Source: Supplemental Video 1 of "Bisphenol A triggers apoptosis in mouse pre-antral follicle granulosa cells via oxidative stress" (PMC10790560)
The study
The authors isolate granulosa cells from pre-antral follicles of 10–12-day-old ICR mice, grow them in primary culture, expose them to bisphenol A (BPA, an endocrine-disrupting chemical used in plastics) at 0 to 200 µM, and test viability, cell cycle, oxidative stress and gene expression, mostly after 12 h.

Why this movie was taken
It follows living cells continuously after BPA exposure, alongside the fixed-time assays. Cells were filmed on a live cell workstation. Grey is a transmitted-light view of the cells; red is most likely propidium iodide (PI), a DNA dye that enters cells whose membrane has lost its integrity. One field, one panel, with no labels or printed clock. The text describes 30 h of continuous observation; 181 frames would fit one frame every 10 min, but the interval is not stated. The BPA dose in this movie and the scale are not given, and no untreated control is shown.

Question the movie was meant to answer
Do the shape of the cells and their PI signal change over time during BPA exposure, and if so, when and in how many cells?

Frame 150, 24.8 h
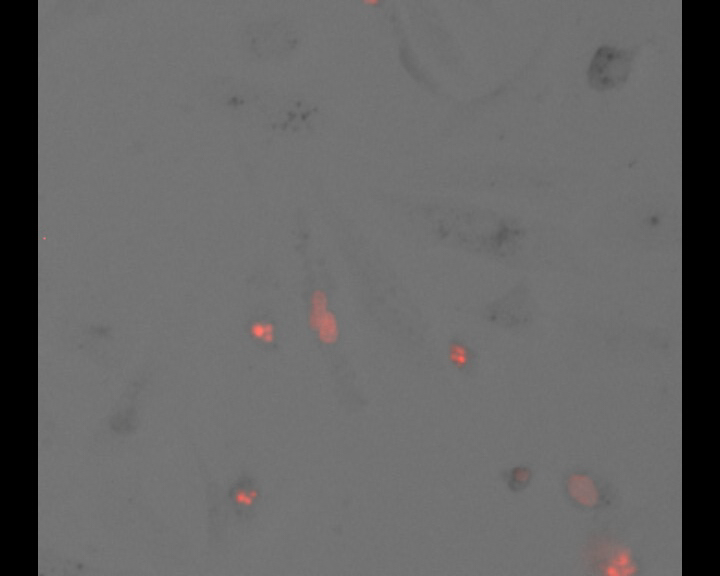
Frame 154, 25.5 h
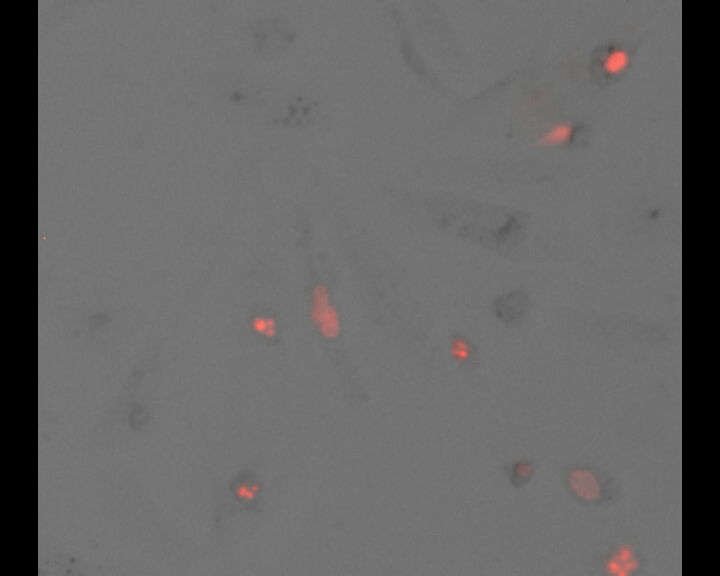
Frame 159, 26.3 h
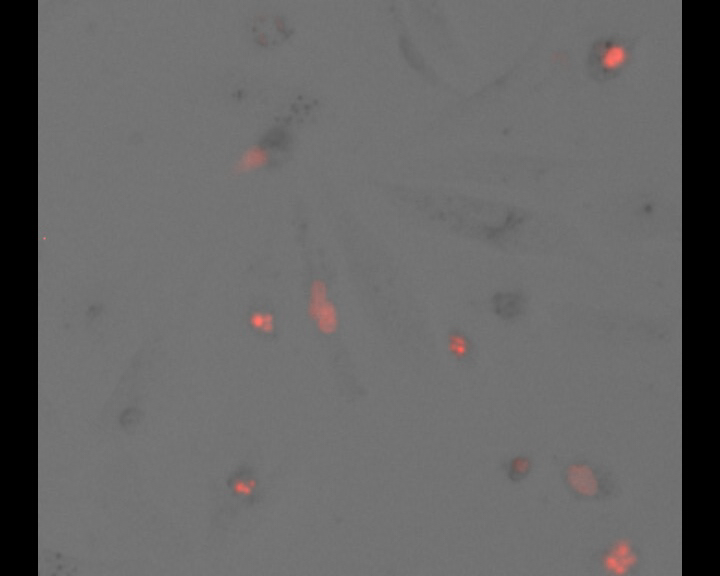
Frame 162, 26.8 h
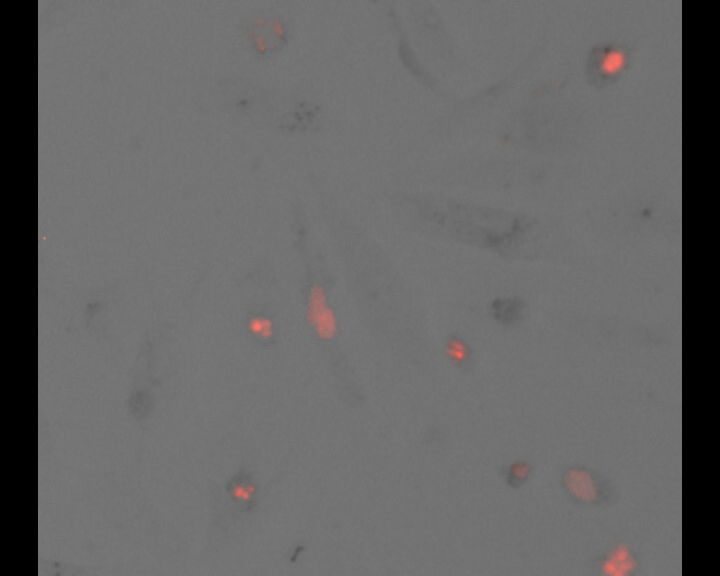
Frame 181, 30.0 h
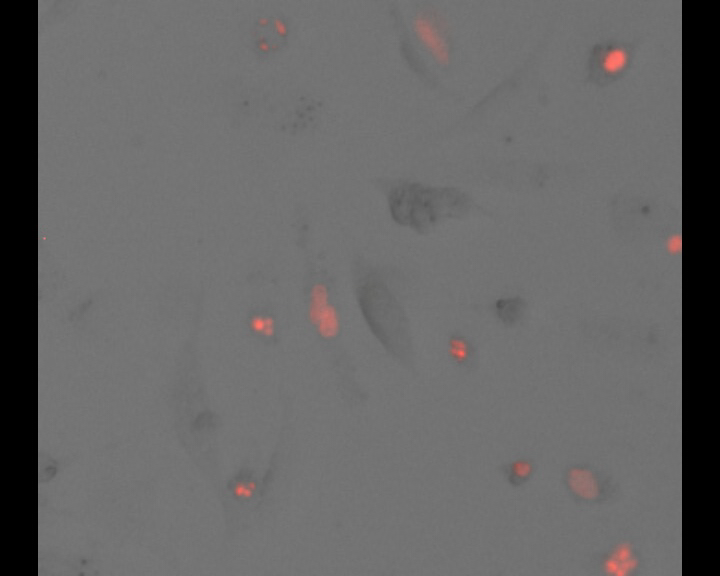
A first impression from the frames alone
A living granulosa cell appears to take up and carry a dead cell during BPA exposure. Seen in frames: the round body that was a bright, loose corpse early on reaches the lower end of a thin cell by about 24.0 h. It then stays within that cell's outline while the cell moves and re-spreads, past corpses that stay anchored. Established knowledge: non-professional phagocytes, including epithelial cells, can engulf apoptotic neighbours. Inference: a granulosa cell is clearing a corpse without macrophages while other cells in the field die, so clearance may be part of the response to damage. A corpse stuck to the upper surface would travel in the same way.

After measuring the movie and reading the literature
Living ovary cell carries off a dead cell
In one field of mouse ovarian support cells dosed with bisphenol A, one dead cell lost all its DNA stain over about 15 hours and was then carried for six hours within the outline of a living, crawling cell, but whether it was really swallowed cannot be seen.

What cannot be tested comes first. Nothing here shows whether the dead cell is inside the living one: no z-section, membrane label, acid sensor or inhibitor. There is one event in one field, no untreated control and no stated dose, so any link to BPA is untested.

What is seen is solid. One corpse enters at the left edge at about 7 h, already bright with propidium iodide (PI), and was tracked in every frame to 30 h. Its red signal falls with a half-life of 1.8 h and is gone by 22.7 h, while the dark body remains. None of 7 other followed corpses did this: one lost about a third and levelled off, the rest kept 86% or more. That excludes bleaching and focus. Between 23.0 and 24.2 h the body moves up to a thin living cell. It then stays within that cell's outline for about six hours while the cell moves and re-spreads. Its surroundings become darker than nearly all random positions only after this merger. Fixed corpses move about a pixel or less. It is not the cell's nucleus.

The first reader's observation is therefore confirmed; engulfment is only partly supported. The best account, about 60% likely, is uptake and digestion by a neighbour. The timing is open. The corpse touched this cell's tip at about 8-9 h and lay beside its lower end at about 16 h, and from 15 to 23 h their hourly steps agree at 6 of 6 sampling offsets. That suggests an early hold. Against it, the grey level around the corpse before 23 h shows no covering cell. During the carrying phase itself, hourly steps agree at only 1 of 6 offsets, with few steps and a body that also shifts within the outline; carrying rests on containment, not on step matching. The main rival is a corpse whose DNA was lost in the medium and which then stuck to the cell's surface. It is not excluded, though it must explain why 7 others stayed red.

The carrier is probably a granulosa cell, but is unmarked. The paper does not report clearance in its text, Figs 1-5 or Additional file 1. That granulosa cells act as phagocytes is established (PMC8229618), and cultured astrocytes gather corpses in the same way (PMC3312890). What is left as new is one well-tracked live case with a rate of PI loss. If right, it warns that a PI count at one time point can miss a death already cleared.

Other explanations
1. Corpse stuck to the upper surface or a trailing process and hauled along, not internalised: 25%. For: gives the same path; no evidence of cover before f139. Against: leaves PI loss unexplained when 0 of 7 others did the same. Not excluded.
2. PI lost by extracellular decay (serum nuclease, chromatin leakage) because this corpse was loose or older; then uptake or sticking at about 24 h: about 30% as the cause of PI loss (compatible with late engulfment or with rival 1). For: PI is gone before visible merger; death time unknown; another corpse lost about 36%. Against: 7 corpses in the same medium plateaued.
3. The carrier's own nucleus: <2%, excluded by tracking.
4. Cell passing over a fixed object: <3%, excluded; the body moves tens of px, fixed corpses about 1 px.
5. Drift, bleaching, focus: <2%, excluded by in-field corpses.
6. Carrier is a contaminating macrophage, stromal or theca cell: about 15%, compatible with engulfment. Spindle cells are seen in the paper's Fig. 1 white-light row, but no marker is shown in the movie.

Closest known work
Nearest opened: PMC8229618 (passages), a review stating that granulosa cells are non-professional phagocytes clearing apoptotic oocytes and, in culture, photoreceptor fragments (citing Yefimova 2020). Its reference list includes Naka 2009, 'Phagocytosis mechanism of apoptotic granulosa cells regulated by milk-fat globule-EGF factor 8' (title only; not opened), which is nearer still. Same: granulosa cells and clearance of dead cells. Different: in the passages read, no time-lapse of one corpse, no PI decay, no BPA.
PMC3312890 (passages): astrocytes gather corpses to the cell body and engulf them in time-lapse; same behaviour, but the material is stored rather than degraded.
PMC5712531 (opened for granulosa terms, no match; abstract): fly ovary follicle cells as phagocytes.
PMC12632748 (abstract only): nucleus elimination follows engulfment in C. elegans.
Left as new: one live record with a 1.8 h PI half-life, in BPA-treated culture.

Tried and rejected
Went against the reading: (a) grey level around the corpse at f50-138 gives no sign of a covering sheet; (b) frame-scale and 1-h co-motion at f146-179 is weak: lag-3 correlations 0.07/0.01, 1 of 6 offsets p<0.05; (c) the earlier circular-shift result for that phase (0.69 against 0.55) used overlapping steps and is not relied on; (d) at f52-90 2 of 6 offsets fail; (e) PI loss precedes visible merger; (f) one other corpse lost about 36%.
Rejected: own nucleus, drift, bleaching, focus. A check's tight-box drift estimate was unstable and was replaced; a check failed on an edge error and was rerun.
Whole-field search for dark bodies tracked 20 frames or more: 42 tracks, 7 moved over 35 px. One is this corpse (its link breaks at f139, at the fast step). The other 6 were not inspected one by one and may be granules of live cells or link errors, so 'only one carried' means only one seen, not a proven absence. 
A check's duplicate-frame check printed no frame pairs outside its limits.

